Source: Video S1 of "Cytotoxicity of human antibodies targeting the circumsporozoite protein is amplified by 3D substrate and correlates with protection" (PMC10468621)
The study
The authors test how 13 human monoclonal antibodies against the Plasmodium falciparum circumsporozoite protein (PfCSP), the main sporozoite surface protein, act on sporozoites in mouse tissues and in vitro.

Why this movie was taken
To watch sporozoites directly in the skin of living, anaesthetised mice with and without antibody. Mice received 100 µg antibody (90 µg unlabelled, 10 µg Alexa Fluor 647-labelled) or, as control, PBS; about a day later GFP-expressing P. berghei sporozoites carrying PfCSP were microinjected into the ear and filmed by spinning-disk confocal (6 planes over 25-30 µm). White: sporozoites and blood vessels (anti-CD31). Magenta: anti-PfCSP antibody. The file opens with nine wide fields (control, L9, 311, 317, mAb10, MGG4, MGU12, 1210, CIS43; bars 50 µm). It ends with close-ups for the eight antibodies in two rows, headed "CSPR" (circumsporozoite precipitation reaction) and "Cytotoxicity" (bars 15 µm). Both parts are labelled "15 min movies"; no clock is visible in the frames seen.

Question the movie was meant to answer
How do sporozoites in the skin move, look and fare with each antibody compared with control, and where does the antibody signal appear?

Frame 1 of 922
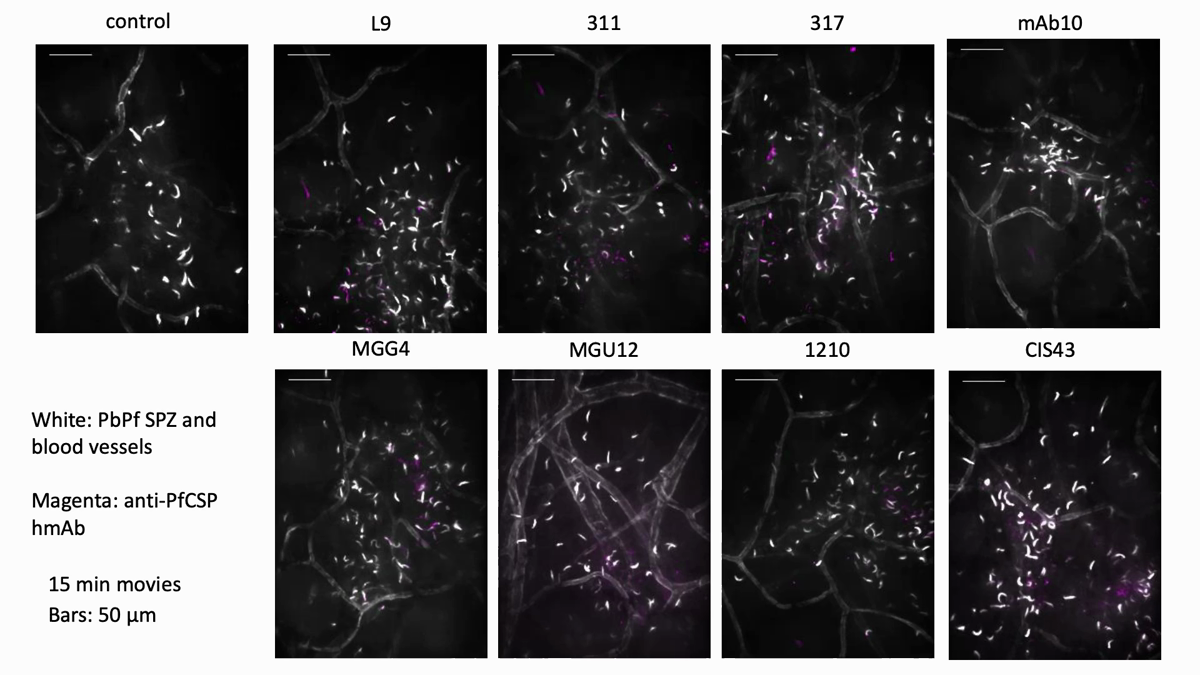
These are malaria sporozoites just placed in living ear dermis, the stage at which the parasite must leave the skin. Each GFP-filled cell is a crescent roughly 10 µm long, coated with PfCSP. In other work, sporozoites glide at about 1-2 µm/s: an actin-myosin motor beneath the plasma membrane pulls surface adhesins rearward, while CSP is also shed behind the cell. Gliding carries them to CD31-lined capillaries, which they enter to reach the liver. Human IgG given a day earlier has had time to leak from blood into the dermis, so the experiment asks whether binding to CSP there slows, strips or kills the parasite.

At this moment, every field holds tens of bright sporozoites, clustered as expected at an injection site among branching vessels. Many are still curved and GFP-filled, so most have probably kept their cytoplasm. The control lacks antibody signal. In the treated fields, antibody already marks scattered patches and some parasite-sized shapes, with a more diffuse haze in MGU12 and CIS43, while mAb10 shows little. Many GFP-bright cells carry no obvious label, though only a tenth of the antibody is fluorescent. The patches could be bound parasites, shed CSP complexes or antibody-laden host cells. One frame cannot show motility, and parasite numbers differ between injections, so density says nothing yet about protection.

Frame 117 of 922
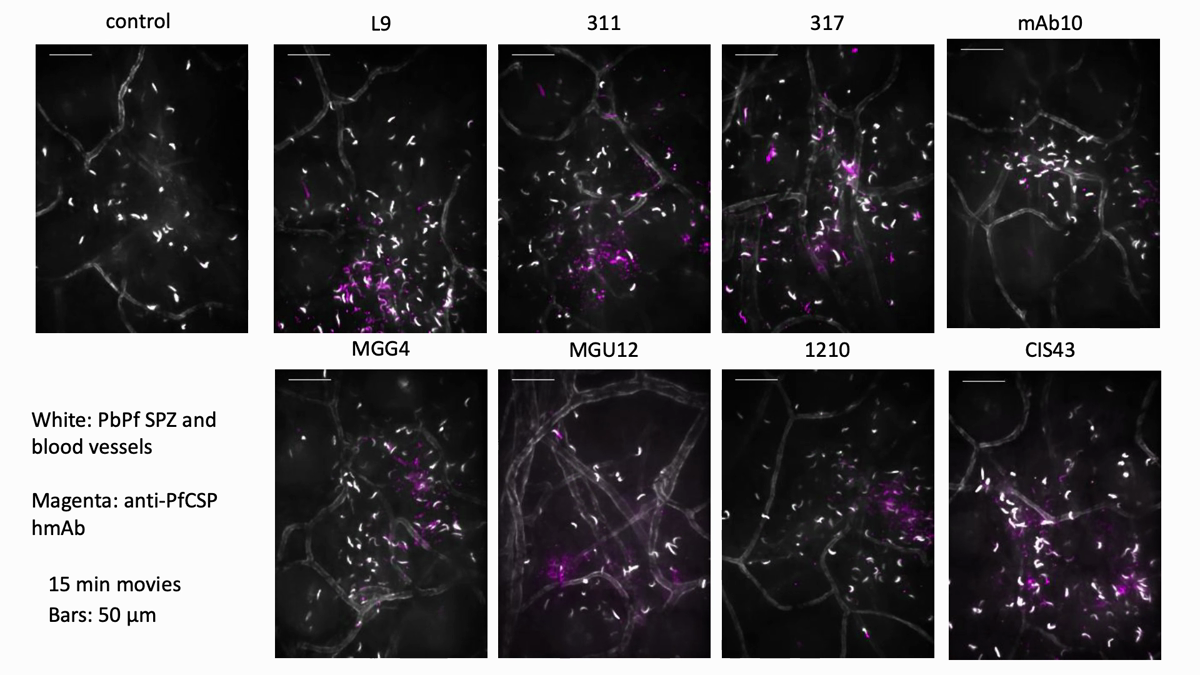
Gliding sporozoites are probably leaving CSP in the dermis, where antibody captures it. In L9, antibody signal grows steadily from a few spots into a dense tangle of curved, parasite-width strands, while GFP-filled crescents around it keep changing position and mostly lack obvious label. Signal that builds up in place, rather than travelling with the cells, fits shed CSP-antibody complexes. Bound parasites that have lost GFP, or host cells taking up complexes, could add to it.

Antibody also accumulates in 311, 317, MGG4, 1210 and CIS43, and in a new hazy patch in MGU12, but mAb10 gains little. Because the patches grow during filming, label already present in the skin cannot explain all of them, though the elongated L9 object that barely changes may be older.

Control parasites rearrange extensively without any antibody signal, as expected for active gliding. Many treated parasites also still move and keep their GFP, so antibody deposition alone does not mean immediate arrest or death.

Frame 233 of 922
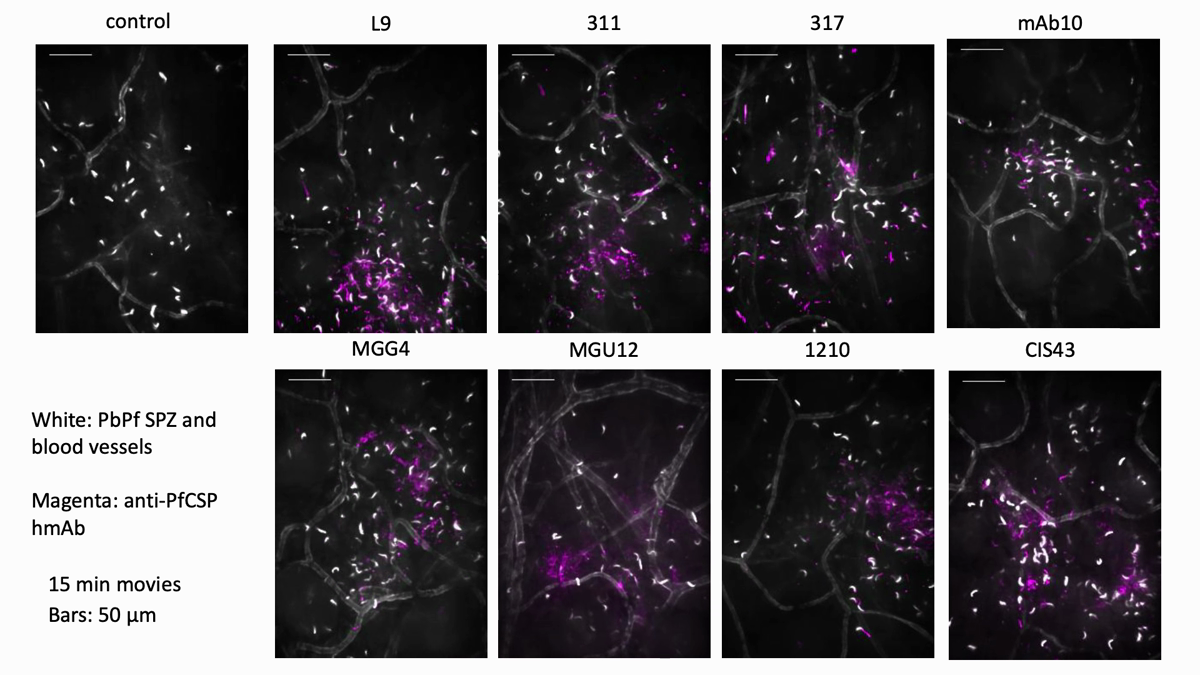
Sporozoites are still shedding CSP into antibody-loaded dermis, and the deposits mostly thicken where they already lie. In L9, the antibody-covered area more than doubles over this interval while the tangle stays put and GFP-bright crescents change position around and through it, which strengthens the shed-complex reading. MGG4's patches enlarge too, and MGU12's becomes denser with haze spreading beyond it. In 317, by contrast, several bright objects hardly change, so some are probably older deposits, immobile labelled parasites or host cells.

mAb10 now joins in, with signal building beside its parasite cluster and in a patch at the far side of the field. The delay could reflect weaker or slower binding, less shedding or less antibody in that skin; one field cannot separate these.

Control parasites keep redistributing but are settling: about 40% of their GFP-bright area is still in place ten frames later, against about 30% in the first interval. Many treated parasites remain GFP-bright. MGU12 has lost the most, about 40% of its starting GFP-bright area against under 10% in the control. That could mean death, but also entry into vessels or departure from the imaged depth.

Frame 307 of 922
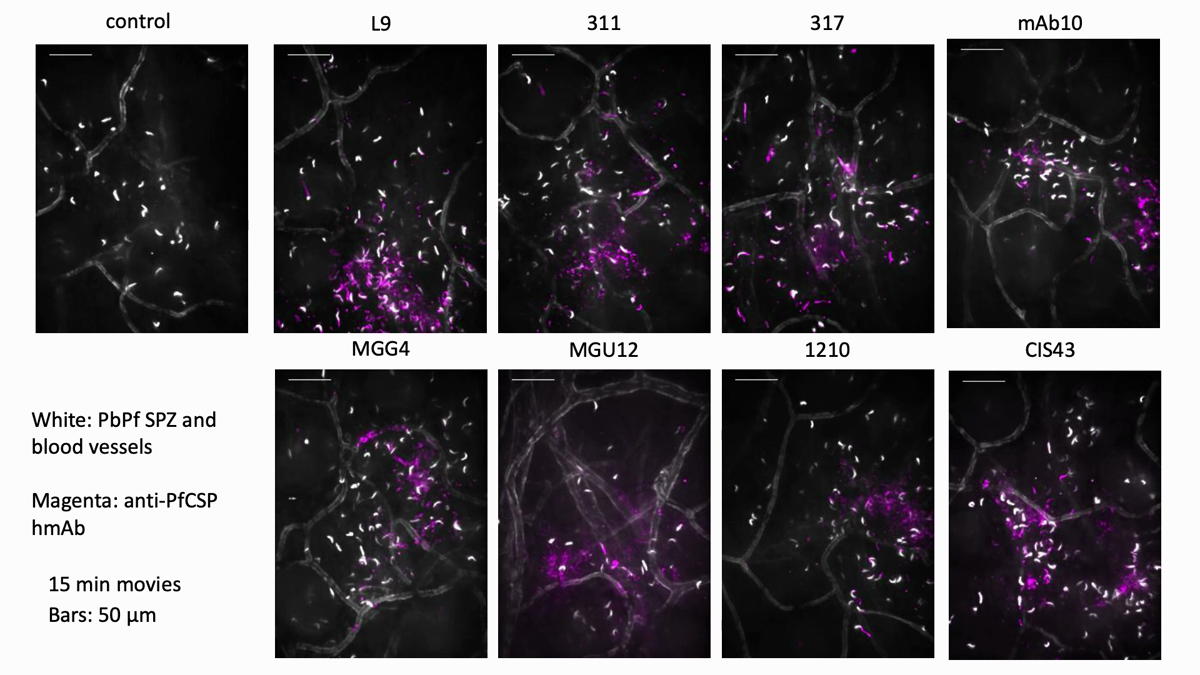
Antibody keeps capturing CSP where sporozoites have been active. In MGG4, the upper deposit lengthens into a thin arc while GFP-bright crescents nearby continue to change position. This is the clearest sign so far of a trail-like deposit, probably CSP shed during gliding, although no single parasite can be followed laying it down. mAb10 is now the field changing fastest for its size: its antibody-covered area nearly doubles as the far patch fills in. L9's tangle, already the largest, still grows by about a third, so shedding there has not stopped. CIS43's deposits become denser among its GFP-bright parasites.

Control parasites are slowing without any antibody: about half of their GFP-bright area now stays in place over ten frames, roughly twice the share at the opening, and one bright cell near the lower edge does not move. Sporozoite motility also becomes more constrained with time in untreated skin in other work (PMC4594146). A stationary sporozoite in treated skin is therefore not by itself evidence of antibody action. L9 crescents outside the tangle still shift. Many treated parasites retain GFP, so widespread killing is still not apparent, though individual losses cannot be separated from departures out of the imaged depth.

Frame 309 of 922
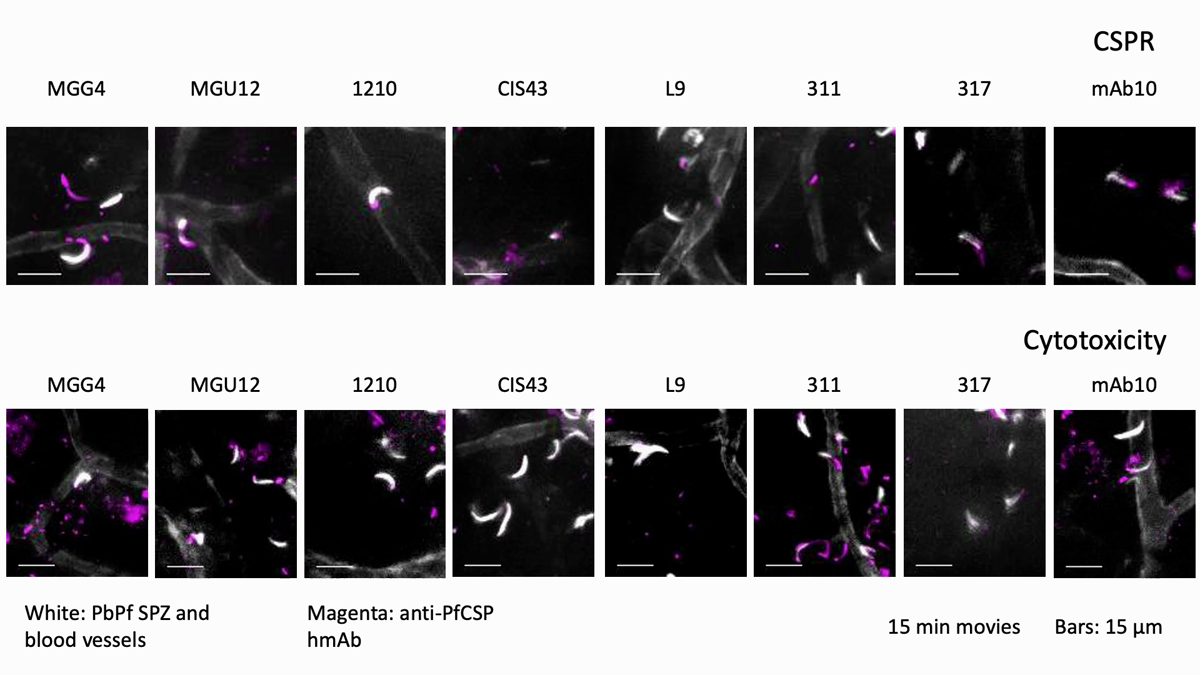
The view now cuts to separate close-ups, so the differences from the wide fields are not changes in the parasites. At this scale, antibody-bound CSP is concentrated at one end or along part of several GFP-filled sporozoites: MGG4, MGU12 and 1210 cells beside capillaries, and 317 and mAb10 cells. This polarity fits the precipitation reaction named by the authors: antibody crosslinks CSP, and the gliding motor probably sweeps the complexes to the rear. Direction of travel is needed to confirm that the labelled end is posterior. Such small caps may have been missed when earlier notes described GFP-bright crescents as lacking obvious label.

In the cytotoxicity row, most sporozoites are still GFP-bright, so few have visibly lost membrane integrity yet. In 311, curved, parasite-width shapes carry antibody but little GFP. They may be dead parasites that leaked cytoplasm, or shed CSP casts; watching GFP disappear from an individual cell would distinguish these.

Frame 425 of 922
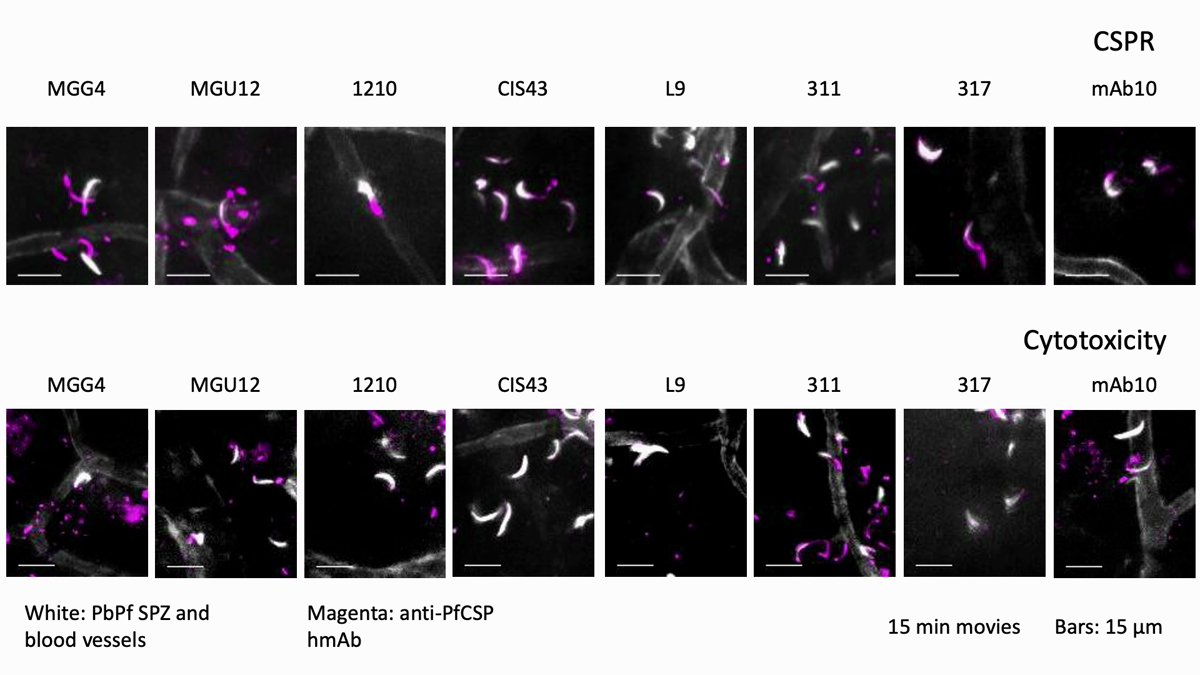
Sporozoites are stripping antibody-bound CSP off their surface, and this interval supplies the missing direction of travel. In MGG4, a GFP-bright parasite straightens and pulls out of the hooked antibody deposit on one end, leaves the hook beside the capillary, and then drops a second piece. In CIS43, a crescent gathers antibody at one end, then moves off in the opposite direction, paying out a beaded thread tipped by a knob. The labelled end is therefore posterior in these cells, where the motor probably sweeps crosslinked CSP. In MGU12, one parasite circles beside its capillary and a ring of antibody spots accumulates along its path. The 1210 parasite pivots almost in place while its cap grows from about 4 to 8 µm.

The MGG4 hook is a proven cast: a curved, parasite-shaped label with no parasite in it. A second parasite then lies in it, where GFP becomes faint for about 40 frames before a bright cell leaves, so a temporary GFP loss over antibody is not proof of death.

Shedding does not guarantee escape: several CIS43 parasites, labelled along their length, barely move in the later part. L9 and 311 crescents still relocate with little visible label. The cytotoxicity fields are frozen on their opening image.

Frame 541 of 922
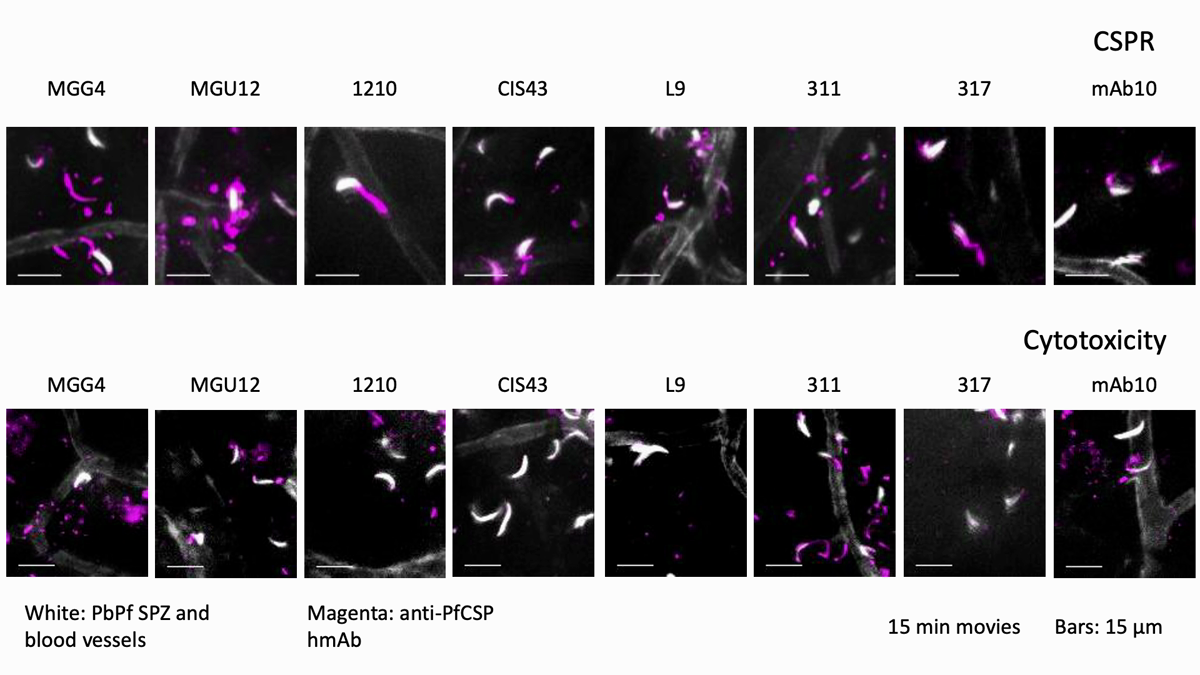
Antibody-bound CSP now either tethers sporozoites or is left behind. The CIS43 parasite's beaded thread gives way, and it moves off with the knob staying in place; near the end another CIS43 parasite starts to withdraw from a deposit at the vessel, so the arrest there is not general. The 1210 parasite does not break free: its cap stretches from about 8 to 15 µm while the body advances only some 8 µm, less than a body length, so the motor is probably still sweeping complexes rearward with poor net propulsion.

The L9 parasite drops an antibody knob, then stalls and drags a new label at an angle to its body. The lower 317 parasite stays attached to its kinked tail, while the upper 317 cell and mAb10's labelled cell only reorient. In MGU12, the circling parasite pauses against thickening antibody and its GFP dims, but a bright parasite is moving there again soon after, so the dimming cannot be read as death.

Unlabelled crescents still cross mAb10's field, so the dermis there permits gliding. In 311, bright, sparsely labelled parasites relocate early; later a rounded-looking cell and a labelled crescent stay put. MGG4's curved deposits keep their shape as parasites come alongside and leave, as expected of casts.

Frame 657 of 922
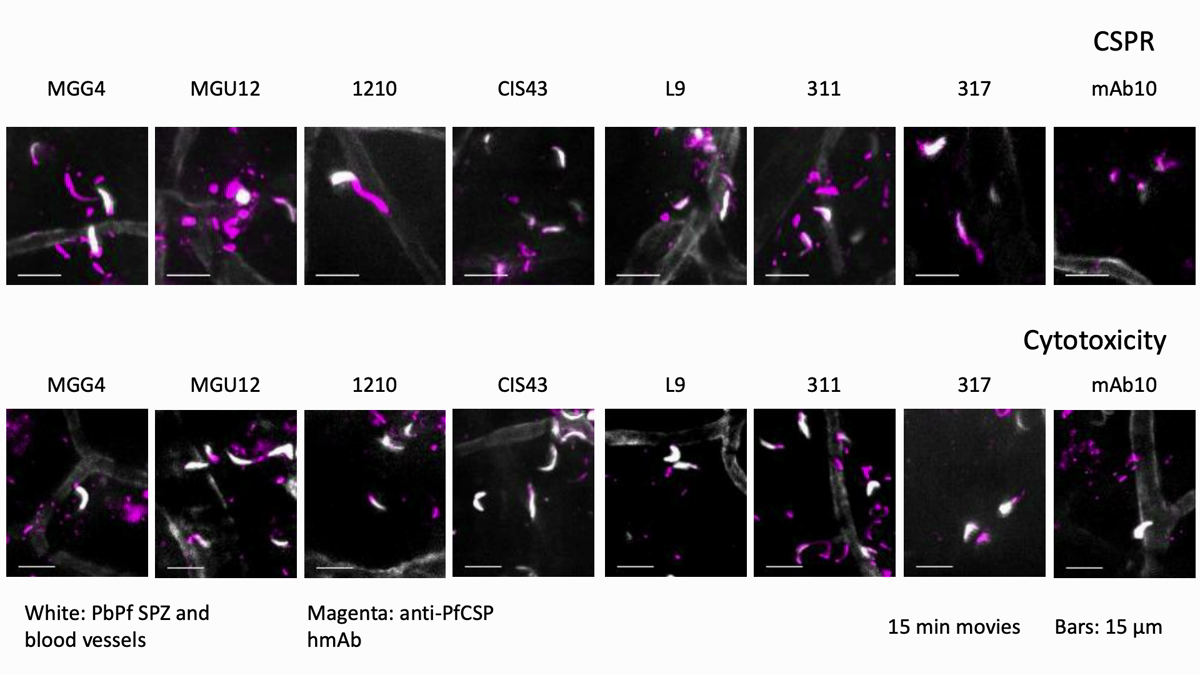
Some sporozoites are breaking free of their CSP-antibody complexes while others remain attached. In CIS43, the capped crescent moves off and an antibody knob stays near where it had been. A second parasite seems to pull out of the lower deposit, leaving a hooked cast. In L9, a parasite appears alongside a capillary, though entry is not resolved. The 1210 parasite keeps its tail and hardly advances. Bright 311 parasites still change position, weakening the slowing I suggested earlier.

In mAb10, GFP fades from a labelled site while antibody stays, and MGU12's parasite looks rounded among its deposits. Membrane damage could explain both, but so could departure from a cast or an end-on view. The CSPR fields then freeze.

The cytotoxicity fields now start. Parasites relocate in several, and 317 cells carry antibody at one end. Most stay GFP-bright, so killing is not yet evident, while 311's GFP-poor curved shapes remain fixed, as expected of casts or dead cells.

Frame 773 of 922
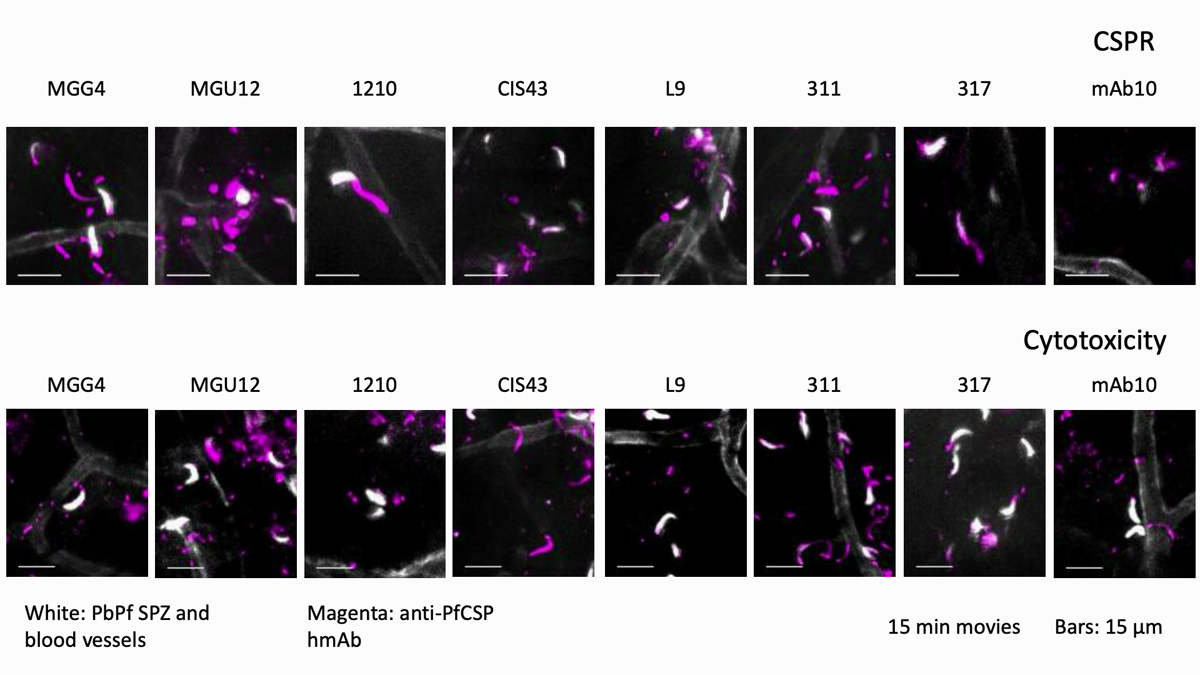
Antibody-bound sporozoites now probably begin to die. In mAb10, a bright, gliding parasite stops across the vessel, gathers antibody at one end, and its GFP fades within about 15 frames, leaving a curved antibody shape fixed where the body lay. In CIS43, a capped parasite stops and fades over about 10 frames in the same way, and later a crescent on the capillary follows. If the labelled 15 min fills the section evenly, each loss takes roughly 10-45 s. In all three, the GFP dims while the body stays put, with no bright cell seen sliding out; cytoplasm leaking through a damaged membrane explains this better than escape from a CSP cast. Antibody then covers more of the body, perhaps because the dead cell exposes more CSP or no longer sweeps it away. GFP briefly beside the first CIS43 remnant is probably another parasite passing, not recovery.

In other work, anti-CSP killing depends on motility and the parasite's own pore-forming protein SPECT2, and CIS43 is described as weakly cytotoxic (PMC11828480). These selected fields cannot test either.

In 317, antibody accumulates into a rounded mass against bright cells. MGG4, L9 and MGU12 parasites keep relocating with GFP, while a capped 1210 parasite turns within a small area. Death therefore strikes individual cells at different times.

